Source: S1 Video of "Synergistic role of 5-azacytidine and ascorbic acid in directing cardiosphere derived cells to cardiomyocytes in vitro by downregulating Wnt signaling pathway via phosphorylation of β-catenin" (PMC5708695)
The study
The authors grow cardiosphere derived cells (CDCs), a progenitor population obtained by explant culture from hearts of 1-month-old male Wistar rats, and test in vitro whether 5-azacytidine (Aza), alone or followed by ascorbic acid (AA), changes their fate, and how Wnt signalling is involved.

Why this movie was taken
To look at live cells of the Aza+AA group on day 10 of a 14-day induction. The cells (passage 2-3, monolayer) received 10 µM Aza for 24 h, then were kept in IMDM with 2% serum, with 10^-4 M AA added every alternate day from day 2. Single panel, transmitted light, no fluorescent marker described; the paper's still images of these cultures are phase contrast, but the mode for this video is not stated. No control is shown. 320 by 240 pixels; 864 frames, about half of them repeats. Frame interval, magnification and scale are not given, and no clock or scale bar is visible in the two frames checked. The last usable frame is much darker than the first, for an unstated reason.

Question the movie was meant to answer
How do the treated cells look and behave on day 10 of induction, and does behaviour differ across the field or over time?

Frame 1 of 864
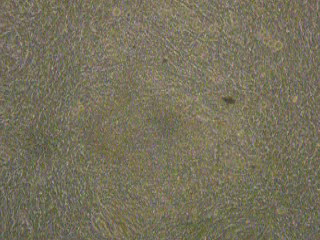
The cells are cardiosphere-derived cells, stromal-like progenitors that migrate out of heart explants and, by day 10 here, have formed a crowded, continuous sheet. Fine, elongated cell outlines fill the field with no clear cell-free gaps. Neighbouring cells lie parallel in streams that change direction from one region to another and curve near the lower edge, as confluent spindle-shaped cells commonly do when they align by contact. A few rounded, refractile bodies on the sheet are probably loosely attached or dying cells; the compact dark body could be a cell clump or debris.

From other work, azacytidine incorporates into DNA and traps DNA methyltransferases, so methylation falls as cells divide and silenced genes can reopen. Ascorbate supports TET demethylases and the prolyl hydroxylases that stabilise collagen, which could favour both cardiac gene expression and a firmer matrix. Wnt signalling can promote or block cardiac commitment depending on its timing.

The functional test is contraction: cells with working calcium cycling and sarcomeres should shorten rhythmically, and gap junctions could synchronise neighbours. One still frame cannot show beating, and neither striations nor individual junctions are resolved. For now, the sheet is dense and locally aligned, but its cardiac identity is unproven, and without a control its appearance cannot be credited to treatment.

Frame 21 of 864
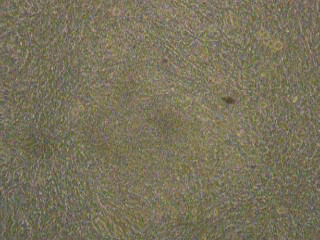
The sheet beats once in this interval: around frame 11 the central cells shorten together and relax again almost at once. The dark body is tugged toward the central cells by a little under a tenth of its own length, then returns. Cells on all sides of the centre, including the lower end of the diagonal stream, move inward at the same moment, while the cells at the far edges stay put. Convergence on one point, with still edges, cannot come from a jolt of the dish and is what a contracting patch pulling on its neighbours would produce.

Such a fast, fully reversed pull means that some cells here have working contractile machinery. Probably a spontaneous calcium rise drives the shortening and re-uptake lets the cells lengthen. Many cells move within one sampled moment, so either several shorten in step, perhaps through gap junctions, or a small core drags a passive layer. One beat shows no rhythm, and striations remain unresolved. No cell migrates, divides or detaches.

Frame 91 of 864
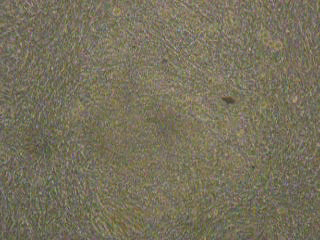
The central patch beats again, once, near frame 71, and is relaxed for the rest of this interval. The dark body and the cells around the centre are drawn inward together and released by the next moment compared. The spacing from the first beat is about 60 frames, and the pull has the same direction and centre, so the same group of cells is probably firing again rather than a new site starting up.

Between beats the layer returns to the same arrangement: the diagonal stream, the curving lower stream and the rounded cells keep their places. Full elastic return fits cells anchored to matrix and to neighbours, which are stretched or dragged briefly and then recoil. Long rest with a very short contraction would fit a slow spontaneous trigger, such as gradual pacemaker depolarisation or periodic calcium release, but neither is reported here. Two beats make repetition likely; their regularity is still unknown.

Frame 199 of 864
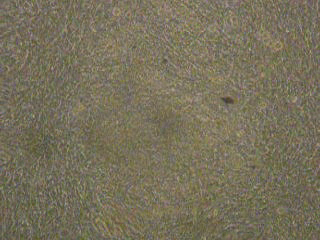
The patch now beats repeatedly: near frames 119 and 157, and again at the current frame, where the cells are caught partly shortened. That explains the dark body sitting slightly toward the central cells now. Cells above, below and on both sides of the centre move inward with it, while those at the far edge and along the curving lower stream hold still.

The beats come about 40 to 50 frames apart, closer than the first two, so the pace is quickening but uneven. Repeated shortening of the same region with full relaxation between is behaviour expected of electrically excitable, cardiac-like muscle; stromal cells holding steady tension would not do this. The pull at frame 157 is larger and reaches across about half the field. Each contraction fills only about one sampled moment, so its apparent strength depends partly on whether the peak was caught. The surrounding layer shows inward drag that fades with distance, as a compliant, anchored sheet would.

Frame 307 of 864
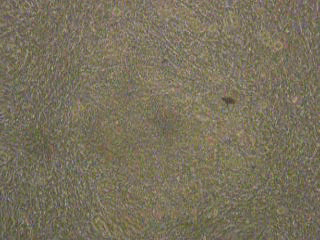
The patch relaxes from the beat caught at the previous frame and contracts once more near frame 251, then is at rest again in the current frame. The contraction gathers cells from all around the centre, including the dark body, and releases them by the next moment compared. It converges on the same central cells as before, which supports a fixed group of contractile cells.

The spacing has lengthened to about 52 frames, after intervals near 40, so the rhythm wanders rather than keeping strict time. Spontaneous beating driven by only a few weakly coupled pacemaking cells would probably vary like this, although changing calcium release could do the same. The pale outline beside the dark body looks short and bright in the current frame, but the body and surrounding cells show no inward pull now, so its shape is grain and not a twitch. The outer streams neither contract nor rearrange.

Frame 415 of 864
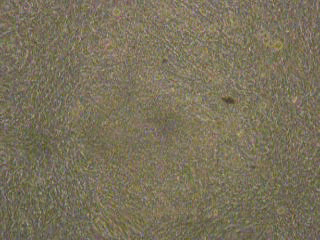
The central patch beats twice here, near frames 311 to 313 and near frame 391, and is relaxed now. Both look weaker than the pull at frame 157, and each is spread over two neighbouring moments compared, so the camera probably caught the flanks of a brief contraction instead of its peak. The convergence is the same: the dark body and cells around the centre move inward together.

The gap between these two beats is nearly 80 frames, the longest so far, so the pace has slowed about twofold from its fastest stretch. A trigger whose rate drifts, such as unstable pacemaking or slower calcium reloading, could cause this; a very short beat lost between frames could also lengthen the gap. The drawn-out form of the pale outline beside the dark body persists at rest and does not mark the contractions. What identifies a beat is many cells being pulled toward one centre at once, not the outline of one cell.

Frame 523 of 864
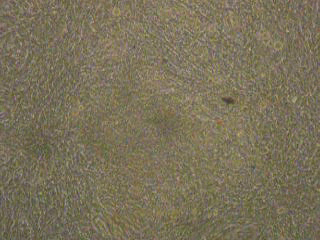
The patch beats strongly near frame 457 and again near frame 517, relaxing fully by the current frame. At frame 457 the dark body is drawn toward the central cells by about a tenth of its own length, and about half the field moves inward, from the diagonal stream above to the cells below the centre. The far edges and the curving lower stream stay nearly still.

The spacing has shortened again to about 60 frames, so the slowing in the previous interval did not herald a stop. The inward movement grows from the convergence point outward, then fades toward the edges. That pattern fits shortening across a broad central group, with the layer beyond it probably stretched and dragged passively. Such agreement in timing could come from electrical coupling through gap junctions, or from mechanical pull alone; the movie cannot separate them. The beat at frame 517 leaves a trace of inward displacement at the next moment, perhaps the tail of relaxation.

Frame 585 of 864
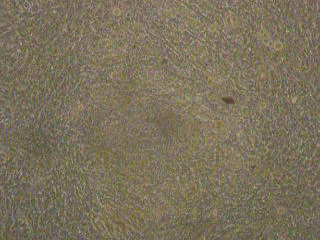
The patch contracts once, strongly, near frame 573 and is back at rest in the current frame. The dark body swings toward the central cells and returns, and cells above, below and on either side of the centre follow the same inward course. The streams at the outer edges keep their place, so the contraction is regional.

This beat is among the largest seen, and follows the last by about 56 frames. Across the central region the cells draw together by under one per cent in length, averaged over active and passive cells; individual muscle cells may shorten far more if they are few or work against a stiff layer. The relaxed arrangement after the beat matches the one before it, which means that the matrix and adhesions store and return the strain without slipping. Contraction this brisk probably requires organised filaments and fast calcium cycling, though neither is visible here, and the cells' origin stays open.

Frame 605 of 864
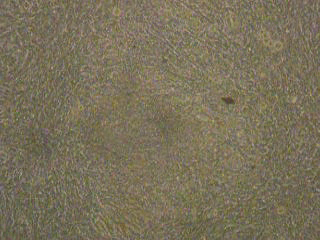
The central patch is resting between beats. Over this short interval the dark body and the cells around the centre hold their positions, with none of the shared inward pull seen at earlier beats. Because beats have come about 40 to 80 frames apart, a quiet stretch of 20 frames soon after the last one is expected and is not a failure to contract.

The pale outline beside the dark body looks short and bright in the current frame, but the surrounding cells do not move with it, so image grain or sharpness explains it better than a twitch in a few cells. Rest is part of the cycle: in cardiac cells calcium is pumped back into its stores and the membrane recovers before the next firing. Here only the mechanical side of that recovery is seen, as a relaxed, anchored layer. The far streams remain still as well.

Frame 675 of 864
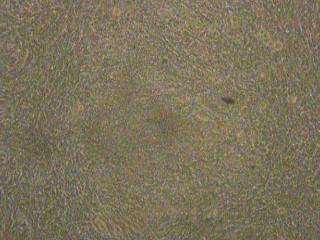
The patch beats once near frame 625, about 52 frames after the previous contraction, and is relaxed in the current frame. The inward pull is smaller than at frame 573 but has the same centre, and is shared by cells above, below and to both sides as well as by the dark body. A partial capture of a brief beat could make it look weak; real variation in strength is also possible, for example if less calcium was released.

The pale outline beside the dark body is drawn out again, but this change does not line up with the beat and so tells nothing about relaxation. The evidence that neighbours are tugged lies in the wider layer, where many cells move together and recoil. The outer streams remain still, so cells there either lack contractile machinery or receive no effective trigger, and they are too far from the patch to be dragged visibly.

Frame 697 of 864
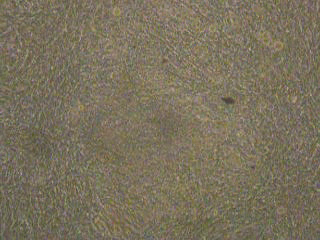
The central patch contracts near frame 689 and has relaxed by the current frame. The dark body moves toward the central cells and returns, and it does not move alone: the diagonal stream, the cells beyond the body, and those below and opposite the centre are all drawn inward at the same moment. This rules out a loose body rocking in the medium, and the still far edges argue against a jolt of the dish.

The last beat seen was about 64 frames earlier, within the range shown so far. The pull is among the stronger ones and ends within one or two sampled moments, as a twitch with quick relaxation would. A sheet that recoils this completely is probably well anchored, with stiff adhesions limiting how far the strain travels. Whether the cells at the margin are excited too, or only pulled, would need a view of their calcium or voltage.

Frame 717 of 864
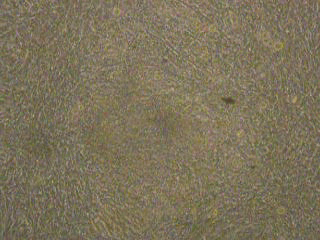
The patch rests throughout this short, closely sampled interval. The dark body keeps its place relative to the central cells, the streams hold their course and no rounded cell detaches or divides. The central texture flickers from moment to moment without the shared inward direction that marked each beat, so it is grain.

The contraction near the end of the previous interval was recent, and beats have been spaced about 40 to 80 frames apart, so the absence of another over 20 frames fits the resting phase of a slow rhythm. Rest between beats is also when the sheet can be compared with its earlier state: the cells lie where they did before contracting, so repeated beating has not visibly shifted or torn the layer. Adhesion to matrix and to neighbours probably holds them, and what times the next beat cannot be read here.

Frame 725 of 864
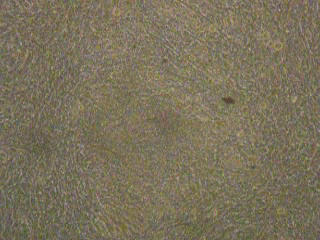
The patch is still at rest over these few frames. The pale outline beside the dark body looks shorter and brighter at the end, but neither the dark body nor the cells around the centre move inward, as they do in every beat seen so far. A change in compression or sharpness is therefore the better reading, especially since the small dark speck by the diagonal stream also looks crisper now.

About 36 frames have passed since the last contraction, which is within the usual pause. The comparison is useful because it separates two kinds of change: a beat displaces a wide region toward one centre and releases it, whereas this one alters a single outline in place. No other part of the layer contracts, and the streams and rounded cells keep their positions.

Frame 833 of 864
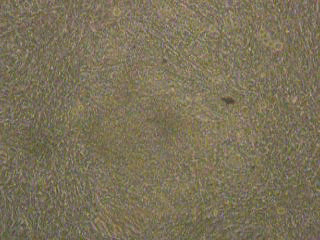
The central patch beats twice more, weakly near frame 777 and strongly near frame 827, and is relaxed in the current frame. In the second beat the dark body moves toward the central cells by a little under a tenth of its own length, with cells on every side of the centre following, then returns. The first converges on the same cells but is smaller, whether because its peak fell between frames or because fewer cells took part.

The pause before frame 777 is about 88 frames, the longest in the movie so far, and the next is only about 50. The rhythm is thus slow and irregular, as might be expected of a small group with unstable pacemaking; a missed brief beat could account for part of the long pause. The pale outline beside the dark body was compact well before the first beat, so its lengthening since is not the relaxation of a twitch. The outer layer still does not beat.

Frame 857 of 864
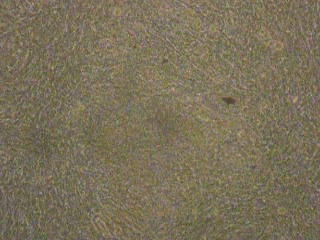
The patch does not contract in this interval, and the movement in the current frame is not made by the cells. The dark body sits very slightly farther from the central cells, but the whole field slides with it: the far edges, the lower stream and the cells near the centre all move the same distance in the same direction. A beat instead draws cells from opposite sides toward one centre and leaves the edges still, so this is a shift of the dish or stage.

The last beat was about 30 frames ago, shorter than any pause so far, so the patch is probably between contractions and has not stopped. The fainter outlines fit a slight disturbance of the view, and the pale outline beside the body says nothing about tension. The layer itself stays intact, with no cell lost or divided.

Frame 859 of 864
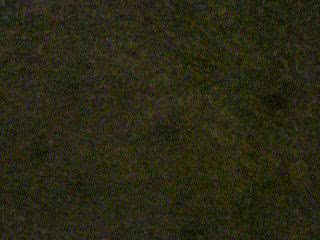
The cells cannot be followed through this interval, so the movie gives no further evidence of how they behave. The whole field dims abruptly and every outline, including the diagonal and lower streams, is lost at once. A layer that recovered the same arrangement after every beat would not dissolve in two frames, and neither contraction nor death would darken the field so evenly. A change in light, focus or dish position is far more likely.

A blurred dark patch now lies farther from the central cells than the dark body did. If it is the body, it has moved far more than any beat moved it, probably because the dish was moved, although detachment cannot be excluded. The rigid slide of the whole field in the previous frame may have been the start of the same disturbance. It ends the view of the beating patch before another contraction could be seen; whether the patch went on beating is unknown.

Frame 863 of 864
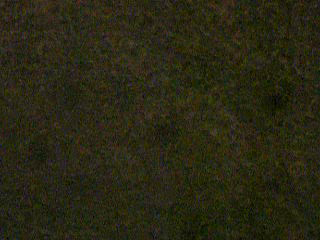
The cells remain unreadable to the end of the movie, so these last frames say nothing new about contraction or fate. The field stays dim, and only a few broad, blurred dark patches persist. They keep their spacing, and two of them lie near broad shadows seen earlier, which fits shading or out-of-focus dust in the light path rather than a sheet peeling away. The patch that might be the dark body also stays put, so nothing here shows it drifting free.

Taken as a whole, the readable part of the movie shows a dense, aligned, anchored layer in which one broad central patch beats: about fifteen brief contractions, slow and irregular, all pulling toward the same cells, while the outer layer stays nearly still. Some cells there must have working contractile machinery and a spontaneous trigger. How many are active and how many are dragged is unresolved. Without markers or a control, the beating cannot be credited to Aza and AA, nor can muscle cells carried over from the heart explant be excluded.

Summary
Cardiosphere-derived cells on day 10 of Aza+AA induction form a crowded, anchored layer, its spindle-shaped cells aligned in streams that change direction between regions (frame 1). One broad central patch of this layer beats. About fifteen times between frames 11 and 827, cells on all sides of the same central point are drawn inward together and released within one or two of the moments sampled. The dark body at the edge of the central cells is tugged by up to about a tenth of its length. Inward movement grows outward from the convergence point, then fades: strong beats (frames 157, 457, 573, 827) visibly displace about half the field, while the far side of the layer and the curving lower stream barely move.

The rhythm is slow and irregular. Beats come 38 to 88 frames apart, about 58 on average; the pace quickens to about frame 199, slows toward frame 391, and has its longest pause before frame 777. The weaker beats may be partly captured, and very brief ones could be missed. Between beats the layer returns to the same arrangement, with no visible migration or division. The whole field slides slightly at frame 857, then dims and becomes unreadable from frame 859, probably from a change of light, focus or dish position.

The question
The movie answers it. Treated cells on day 10 are a dense, aligned, adherent layer that beats spontaneously. Behaviour differs across the field: a central patch contracts while the outer layer stays quiet or is passively dragged. It also differs over time, with brief contractions separated by long, uneven rests. Beating implies working contractile filaments and a spontaneous trigger, probably calcium cycling, but neither is visible, and the movie cannot say whether gap junctions or mechanical pull coordinate the cells. A companion movie of this group on day 14, which the authors describe as 2 beats per second, shows about twelve times as many beats per frame over a larger part of the field. If both were recorded at the same rate, the day-10 patch beats roughly once in six seconds, and the beating later spreads and quickens. With no control or cardiac marker here, nothing can be credited to Aza, AA or Wnt signalling.

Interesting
1. Many cells move inward together, but the contractile core may be smaller than the moving area. I am confident of the shared beat, not of how many cells drive it. In other work fibroblasts can relay excitation between strands of heart muscle cells over up to 300 µm (PMC10538996), so the outer cells might carry the signal without contracting. A calcium or voltage dye with a gap-junction blocker, then blebbistatin, would separate excitation from passive pull.

2. Beating is unexpected from azacytidine alone: in another study, rat cardiosphere-derived cells treated with it made some cardiac proteins but neither beat nor formed sarcomeres (PMC8271094). Ascorbate might help, or muscle cells carried over from the explant could be responsible; I cannot choose. Untreated, Aza-only and AA-only cultures, lineage tracing, and α-actinin and connexin-43 staining of the beating spot would test this.

3. The beat interval varies more than twofold. I am fairly sure of this, though a missed beat could exaggerate the longest pauses. Unstable pacemaking in a small group is a likely cause; longer, faster recordings with blockers of the pacemaker current or of calcium release would show which clock sets the pace.

